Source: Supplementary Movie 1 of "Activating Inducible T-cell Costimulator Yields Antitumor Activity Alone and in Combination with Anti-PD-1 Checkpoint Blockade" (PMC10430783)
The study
The authors test feladilimab, a humanized IgG4 antibody against the human T-cell costimulatory receptor ICOS, in cultured human immune cells, mouse tumour models and patients.

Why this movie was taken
It is part of the in vitro description of ICOS on activated primary human T cells exposed to the antibody. T cells were pre-stimulated for 48 hours (anti-CD3 in the legend; anti-CD3/CD28 beads in the methods for the related imaging), labelled with AlexaFluor 488-feladilimab, and added to human dendritic cells attached to a coverslip. Green is the labelled antibody, reporting ICOS; grey appears to be a transmitted-light image. It is the only label, so no separate marker distinguishes T cells from dendritic cells. Single panel, confocal, 63x oil objective. Timing is unsure: the legend says 0–30 min, the methods say one image every 5 min for 2 h. No clock or scale bar is visible.

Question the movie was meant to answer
How are ICOS signal and its location on the cells distributed over time in the co-culture, and how do the cells behave?

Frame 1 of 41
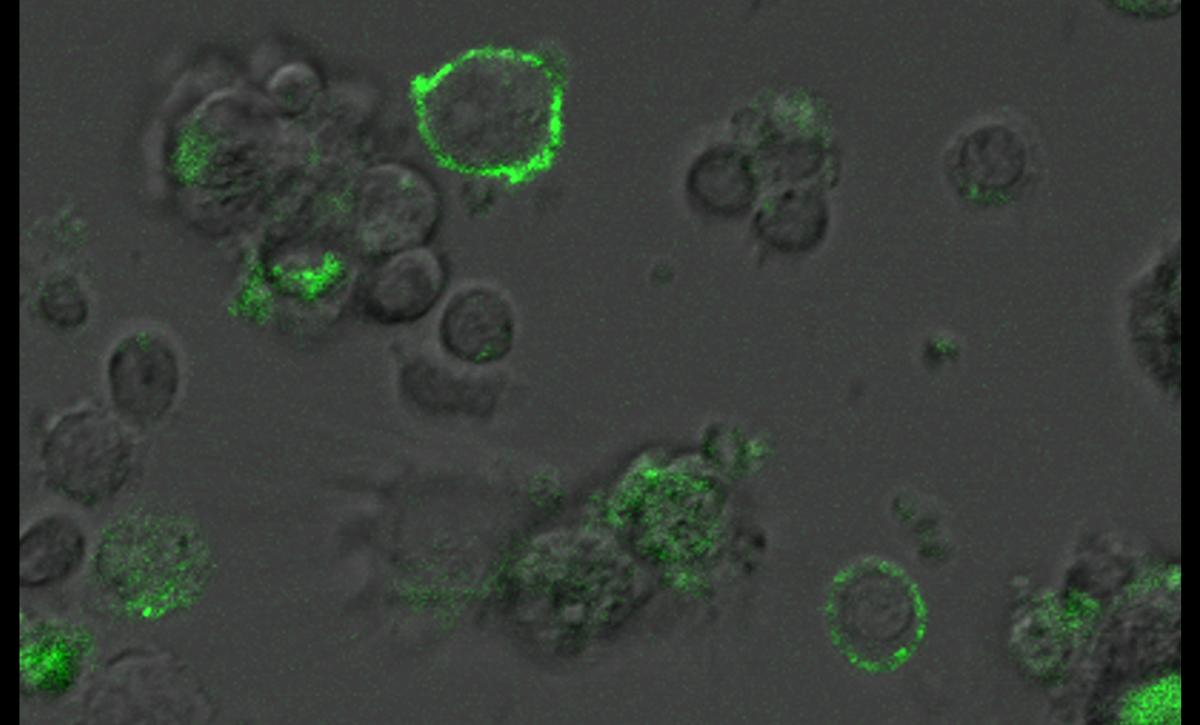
Activated T cells are meeting dendritic cells here, and the labelled feladilimab marks where ICOS sits. Resting T cells carry little ICOS. Signals through the T-cell receptor and CD28 raise it over a day or two, so 48 hours of stimulation should give abundant but uneven expression. ICOS normally binds ICOS-ligand on antigen-presenting cells and signals through PI3K to support survival and cytokine production; on artificial bilayers carrying ICOS-ligand, helper T cells sort ICOS into the synapse and release it there in small vesicles (PMC6748831). The antibody is bivalent and could cluster ICOS itself, and its IgG4 Fc can engage Fc receptors, so dendritic cells may hold or crosslink it too. Another clinical anti-ICOS antibody blocks ICOS-ligand binding (PMC7545189), so labelled ICOS may not be free to bind ligand. The movie asks whether ICOS stays spread, collects at contacts or moves inside.

At the start, ICOS is largely at the surface of the clearest positive cells. One large, isolated cell, probably an activated T-cell blast, has a nearly continuous rim with denser patches and a dark interior; a smaller cell has a beaded ring, suggesting small receptor clusters. Several small round cells are almost unlabelled, fitting uneven induction. In one cell cluster the antibody is concentrated in a patch, possibly at a contact. The large granular cells, perhaps dendritic, carry speckled signal that could be Fc-bound, internalised, autofluorescent, or surface membrane cut tangentially.

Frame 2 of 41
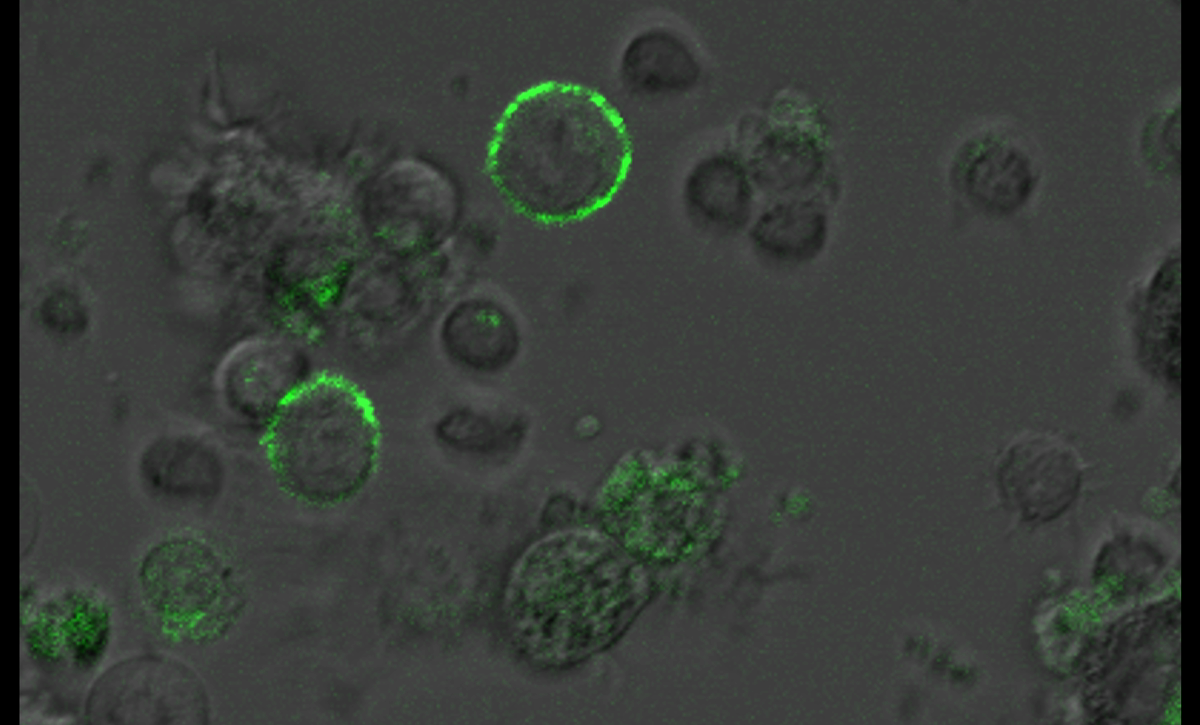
The T cells are loosely attached and mobile, while ICOS stays mainly at their surface. The large blast, if it is the same cell, has shifted about half its diameter and changed from angular to nearly round. Its dense corner patches have given way to a more even, finely beaded rim, so those patches were probably membrane folds or temporary ICOS clusters, not a stable cap. Its interior remains mostly dark, giving little sign of bulk antibody uptake.

A second strongly ICOS-positive cell now touches a weakly labelled cell beside the large cluster. Its rim is denser on the cluster-facing side, but the brightest stretch lies away from the direct contact, so ICOS recruitment to a synapse is not established. It may have crawled, drifted or settled into focus. The smaller ringed cell seen earlier has left its place. The cluster's bright patch has shrunk and dimmed, through rearrangement or a focus change, whereas the granular cells keep their position and speckled label, consistent with adherent dendritic cells.

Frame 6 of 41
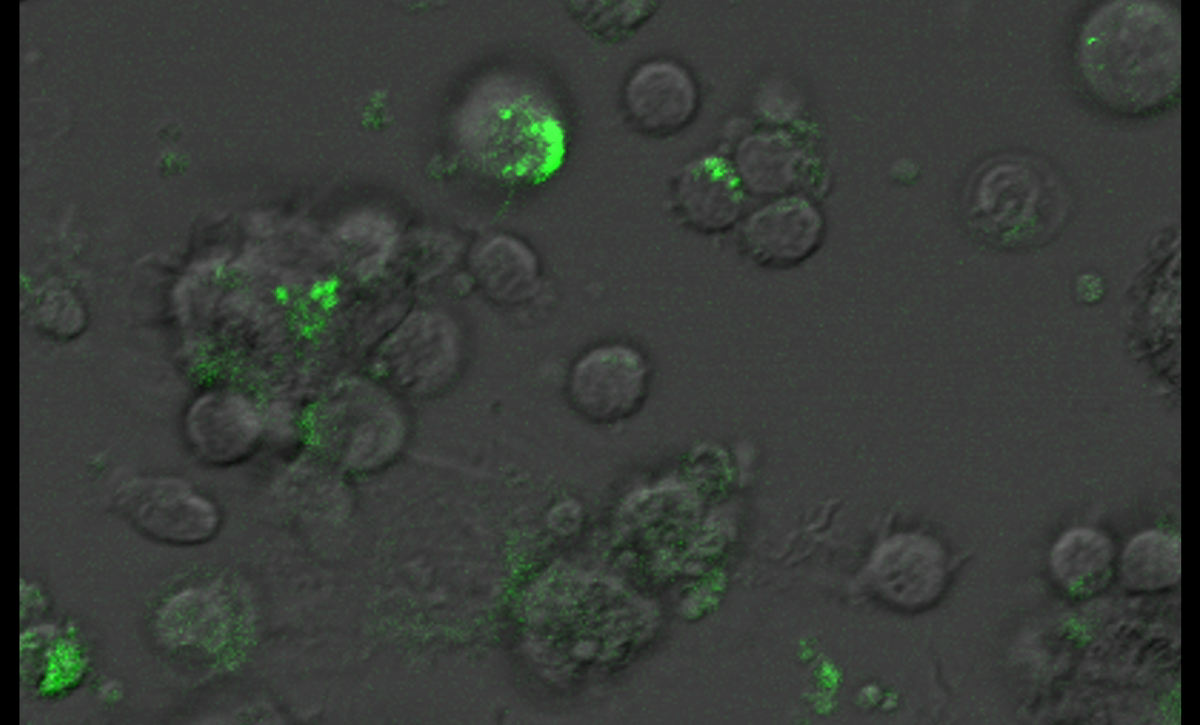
The large blast has probably begun to cap its ICOS. Its rim first became dimmer and more broken while still encircling the cell, with the densest beads on one flank, and the receptor then appeared as a bright crescent and coarse clumps on that same side, with the rest of the visible surface nearly bare. Bivalent antibody can link receptors into patches that cortical actin flow sweeps to one pole, as in classical antibody capping. The crescent faces no visible partner, so this looks more like crosslinking or polarity toward a uropod than a synapse. A faint beaded strand trailing beneath it may be a retraction fibre. The focal plane has shifted, and the blast's outline is about a quarter narrower, so it is cut nearer its top or bottom: the inner clumps may simply be surface clusters seen face-on, though early endosomes are possible.

The second positive cell, if correctly tracked, has also lost its even rim, first becoming beaded and then keeping a weak patch toward the weakly labelled neighbour and cluster. A small cell in the trio gained bright puncta near its neighbour, a possible contact accumulation. The change of plane makes all of these changes, including how bare the blast looks, less secure than the loss of an even rim.

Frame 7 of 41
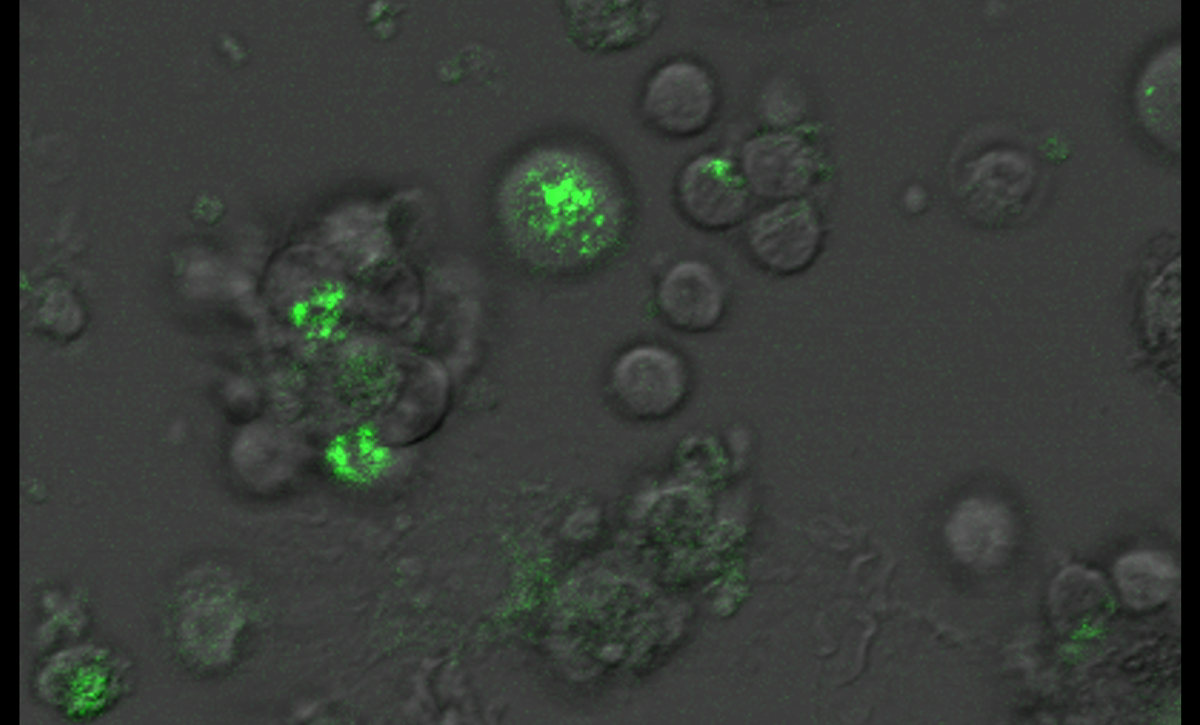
The large blast still holds its ICOS in coarse clusters, but the crescent on its flank is gone: a dense clump and scattered beads now lie across the cell's face, with almost no labelled rim. The section still seems to graze the blast away from its middle, so this is probably the patched or capped surface seen face-on, reached by rolling, by a further change of plane, or both. Endocytosis of crosslinked receptor could look similar, and one optical plane cannot separate them. The cell also moved roughly toward its former cap side, which weakens my earlier uropod suggestion, unless it simply rolled or drifted.

The neighbouring cell cluster has become more compact, with rounder cell outlines, as adhesive contacts being remodelled would produce, though focus also changed. One ICOS patch persists inside it as a broken ring of clumps, possibly at a cell–cell interface. A second, much brighter set of clumps has appeared at its lower edge, close to where the second positive cell kept its weak patch. This is therefore probably that cell's own ICOS, patched like the blast's, although identity is uncertain there. In the trio, the puncta are now a compact patch near the cell's upper edge, making stable recruitment to its neighbour less convincing.

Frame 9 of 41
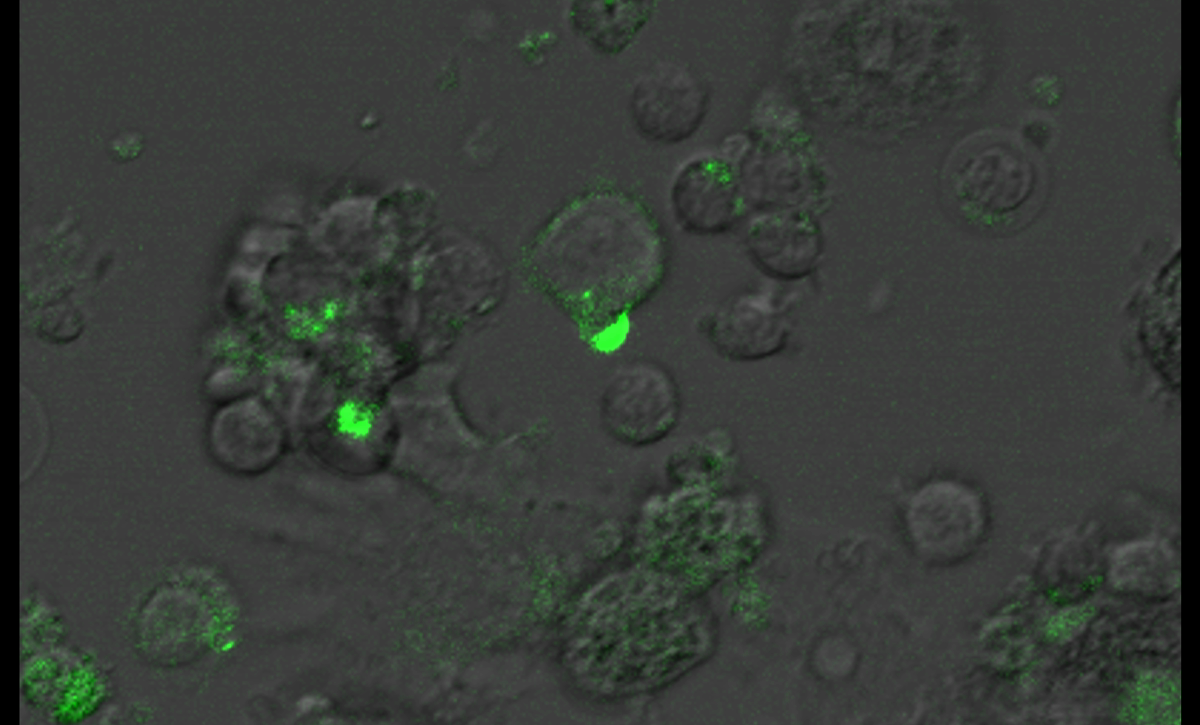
The large blast has now gathered most of its visible ICOS into one saturated cap at the tip of a tapered pole, leaving a faint, sparse rim and a small spot just inside. The coarse clumps seen earlier were therefore probably mostly surface clusters, later pulled together by cortical actomyosin, rather than antibody already taken up in bulk. The narrowed pole revives the uropod idea, although the cell's net shift was toward the cap, whereas a crawling T cell trails its uropod. Rolling or drift could explain that. A weakly labelled cell lies just beyond the tip, but a gap remains, so a synapse is not shown.

In the neighbouring cluster, the lower clumps have condensed into one dense spot at about the same time as the blast capped. If they belong to the second positive cell, two T cells in different surroundings have condensed their ICOS together, which fits antibody-driven capping; recruitment to a cluster contact remains possible. The upper patch is dimmer and more broken, perhaps partly from refocusing. A thin, nearly unlabelled sheet reaches out beside this spot; it could be a spread adherent cell or the flattened lamella of a motile one.

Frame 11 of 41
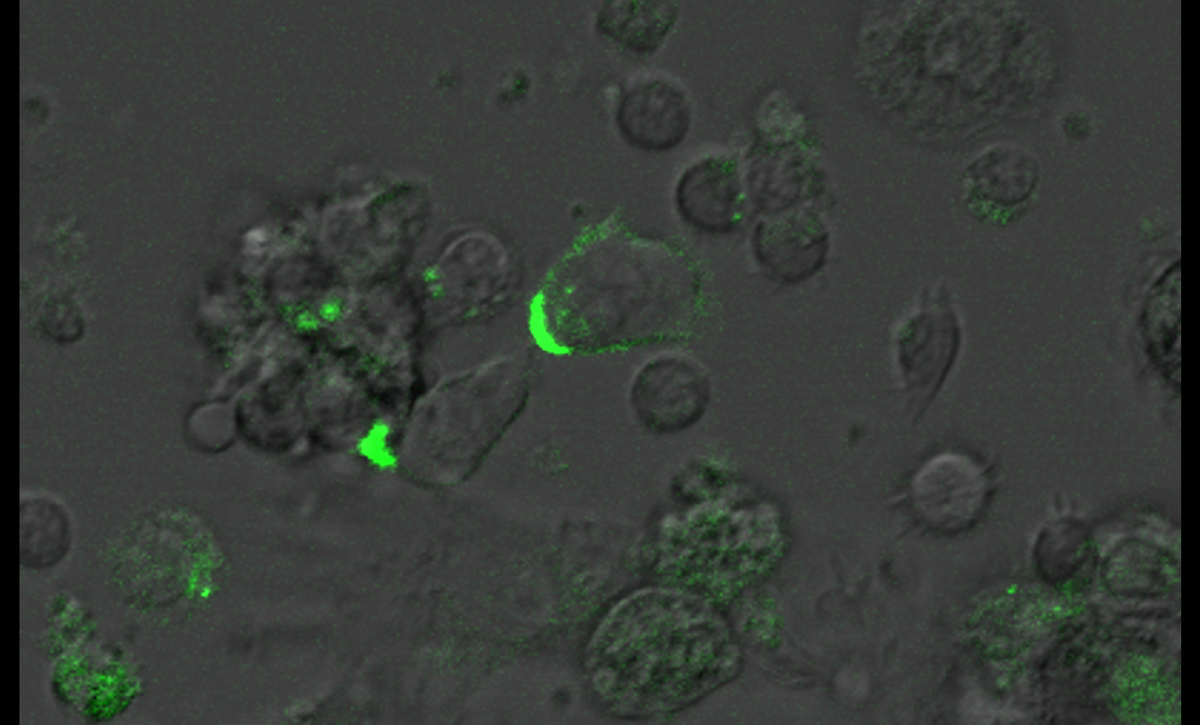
The large blast keeps most of its ICOS in a stable cap, but the cap has swung about a quarter-turn around the cell and spread from a compact tip into a crescent as the cell elongated. Crosslinked receptor tethered to cortical actin would turn and stretch like this with the surface. The opposite end is only faintly beaded, which fits front–rear polarity with a uropod-like cap. The cell's shift is close to that of nearby granular cells, so it cannot reveal crawling direction; the trio stayed in place, so the granular cells themselves are moving, not the stage. Puncta just inside the crescent may be early endocytosis or clusters on the tilted surface.

At the neighbouring cluster, the other dense patch now lies between the cluster and an elongated, weakly rimmed cell. Faint rim plus one dense patch at an end is the blast's pattern too, so this is probably a second capped T cell, with the patch as its uropod as it crawls out; a contact remains possible. The thin sheet seen beside the cluster was probably this cell flattened. A nearby round cell carries small ICOS puncta facing the cluster, possibly another contact.

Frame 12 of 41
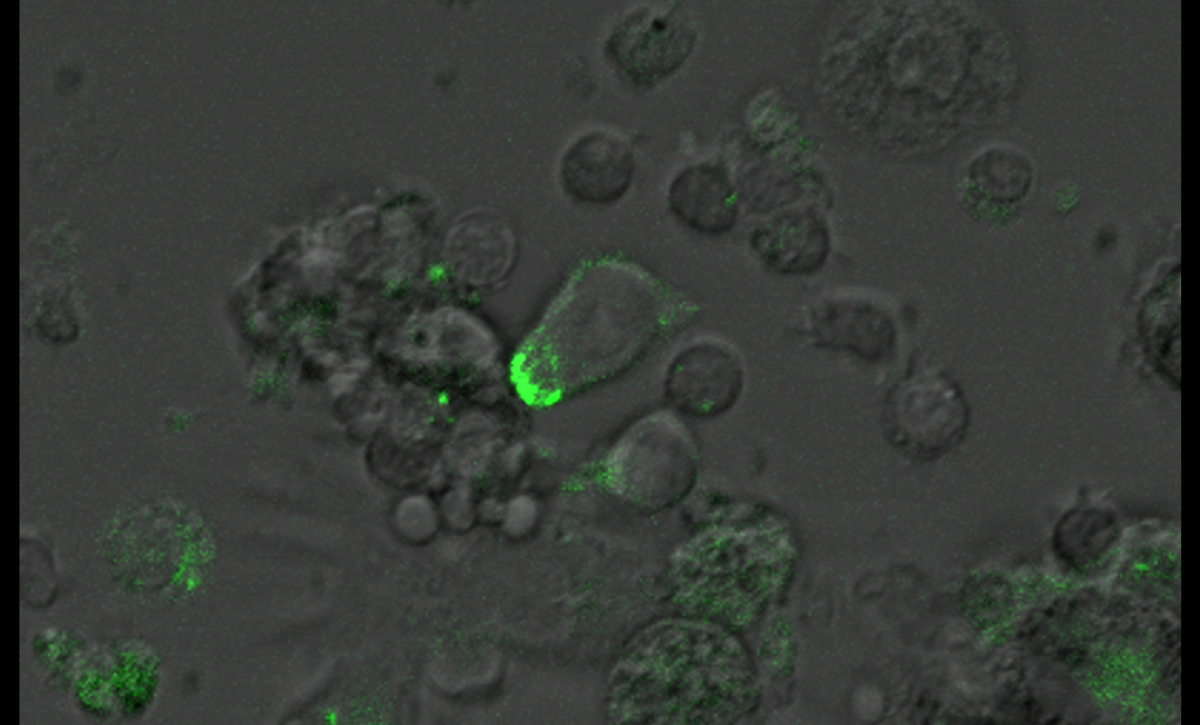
The large blast keeps its ICOS polarised and looks more like a crawling T cell, with a broad, weakly labelled body and a narrowed, capped pole. The continuous crescent has separated into bright lobes with many fine puncta behind them. This could be tilted surface clusters, patches loosening, or some uptake; one plane cannot decide. The capped pole now lies close to the cluster, but the cap curves around the whole tip, so an ICOS-driven synapse is still unproven.

The elongated cell has left the cluster's edge. It is probably the pear-shaped cell now farther away, whose tapered, ICOS-labelled tail points back toward the cluster. That favours a trailing uropod over a contact, although its signal is far weaker than the dense patch that vanished, leaving identity and focus uncertain.

Small ICOS puncta persist where a round cell meets the cluster and between two trio cells, making local contact accumulation there somewhat more plausible. The cluster itself has been rearranged, and its internal patches are now smaller.

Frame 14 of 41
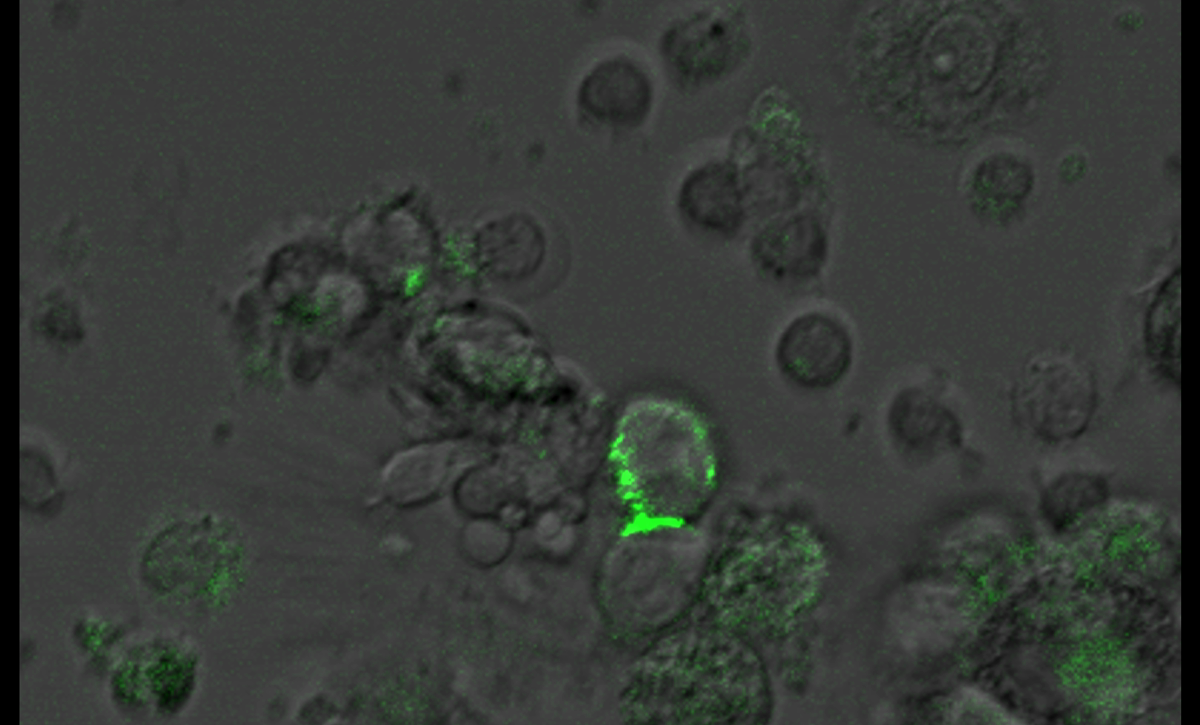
The movie's strongest candidate for an ICOS-rich contact has formed. A rounded cell, probably the large blast after moving about one body length, is pressed against a faintly labelled neighbour, and ICOS forms a dense, flat band along the shared boundary. ICOS-ligand or Fc receptors on the partner could hold it there, or antibody could bridge ICOS between two T cells: the partner is probably the pear-shaped cell, now rounded and without its labelled tail. The rimmed cell stands almost where the pear-shaped cell was, however, so the two may be swapped, and either could own the band. A cap had formed on the blast before this contact, so it may simply have brought pre-clustered receptor to it.

The rimmed cell carries beads around most of its edge, especially on the flank facing the cluster. If it is the blast, much of its ICOS remains at the surface and the cap can partly disperse or be re-sorted, and its travel roughly toward the capped side again weakens a trailing uropod; if it is the other T cell, no dispersal is needed.

The cluster has loosened but keeps a compact ICOS patch beside one rounded cell. The trio's bright punctum is gone, so I overrated that contact's stability.

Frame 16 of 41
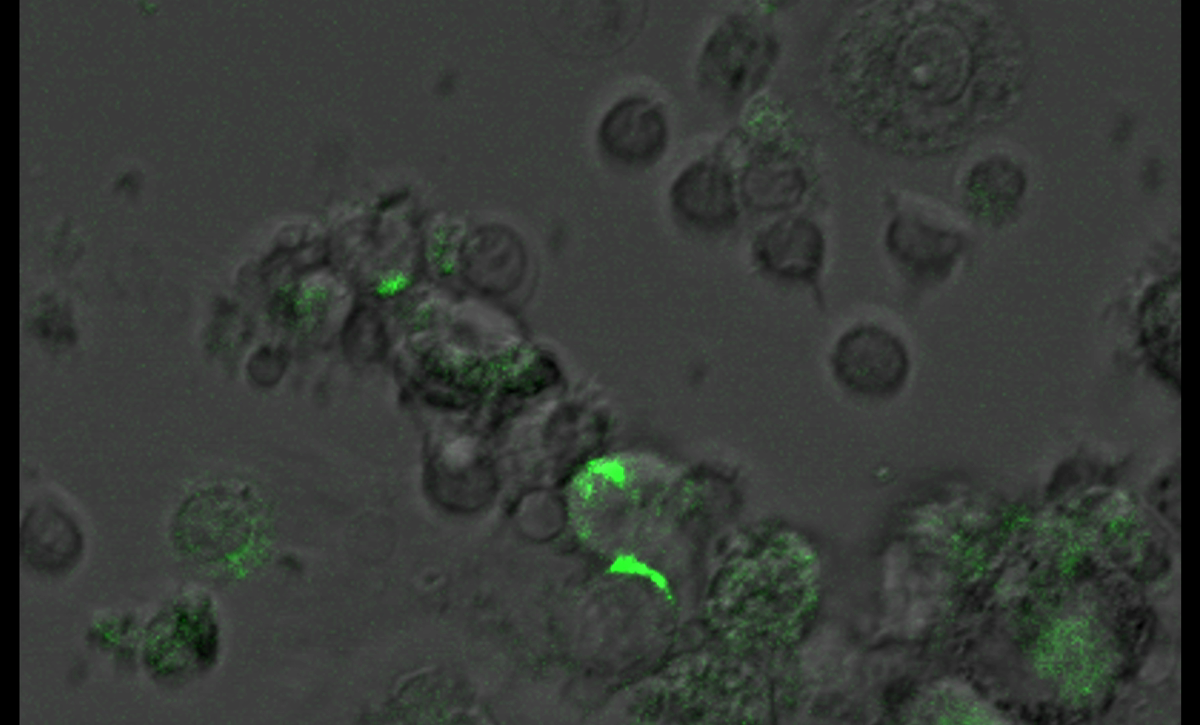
ICOS now sits in two dense surface pools at the contact. The band has stayed with the shared boundary as the pair shifted, and it now curves around the partner's rounded edge with a thin tail along its flank. That persistence strengthens the case for a real adhesive contact, though ICOS-ligand, Fc receptors and antibody bridging remain possible anchors, and the partner has blurred out of focus.

The beaded rim of the upper cell, probably the blast, is largely gone, replaced by a dense patch at the pole facing the cluster. It may have been a passing stage before re-clustering, unless the focal plane changed what was visible. The two pools are about equally bright, so they could also be the separate caps of two ICOS-positive cells pressed together, with the band belonging to the partner. The upper cell adjoins the cluster's lower end, so its patch could mark a second contact, or simply crosslinked receptor swept to one pole.

The cluster's compact ICOS patch persists. A weakly labelled, angular cell has crawled toward the trio, and the trio's lower cell has grown a thin tail without leaving, so shape change does not need much detectable ICOS. The adherent clump beyond the solitary cell has been carried about a third of a blast diameter while the trio stayed put, as if spread adherent cells were pulling on it.

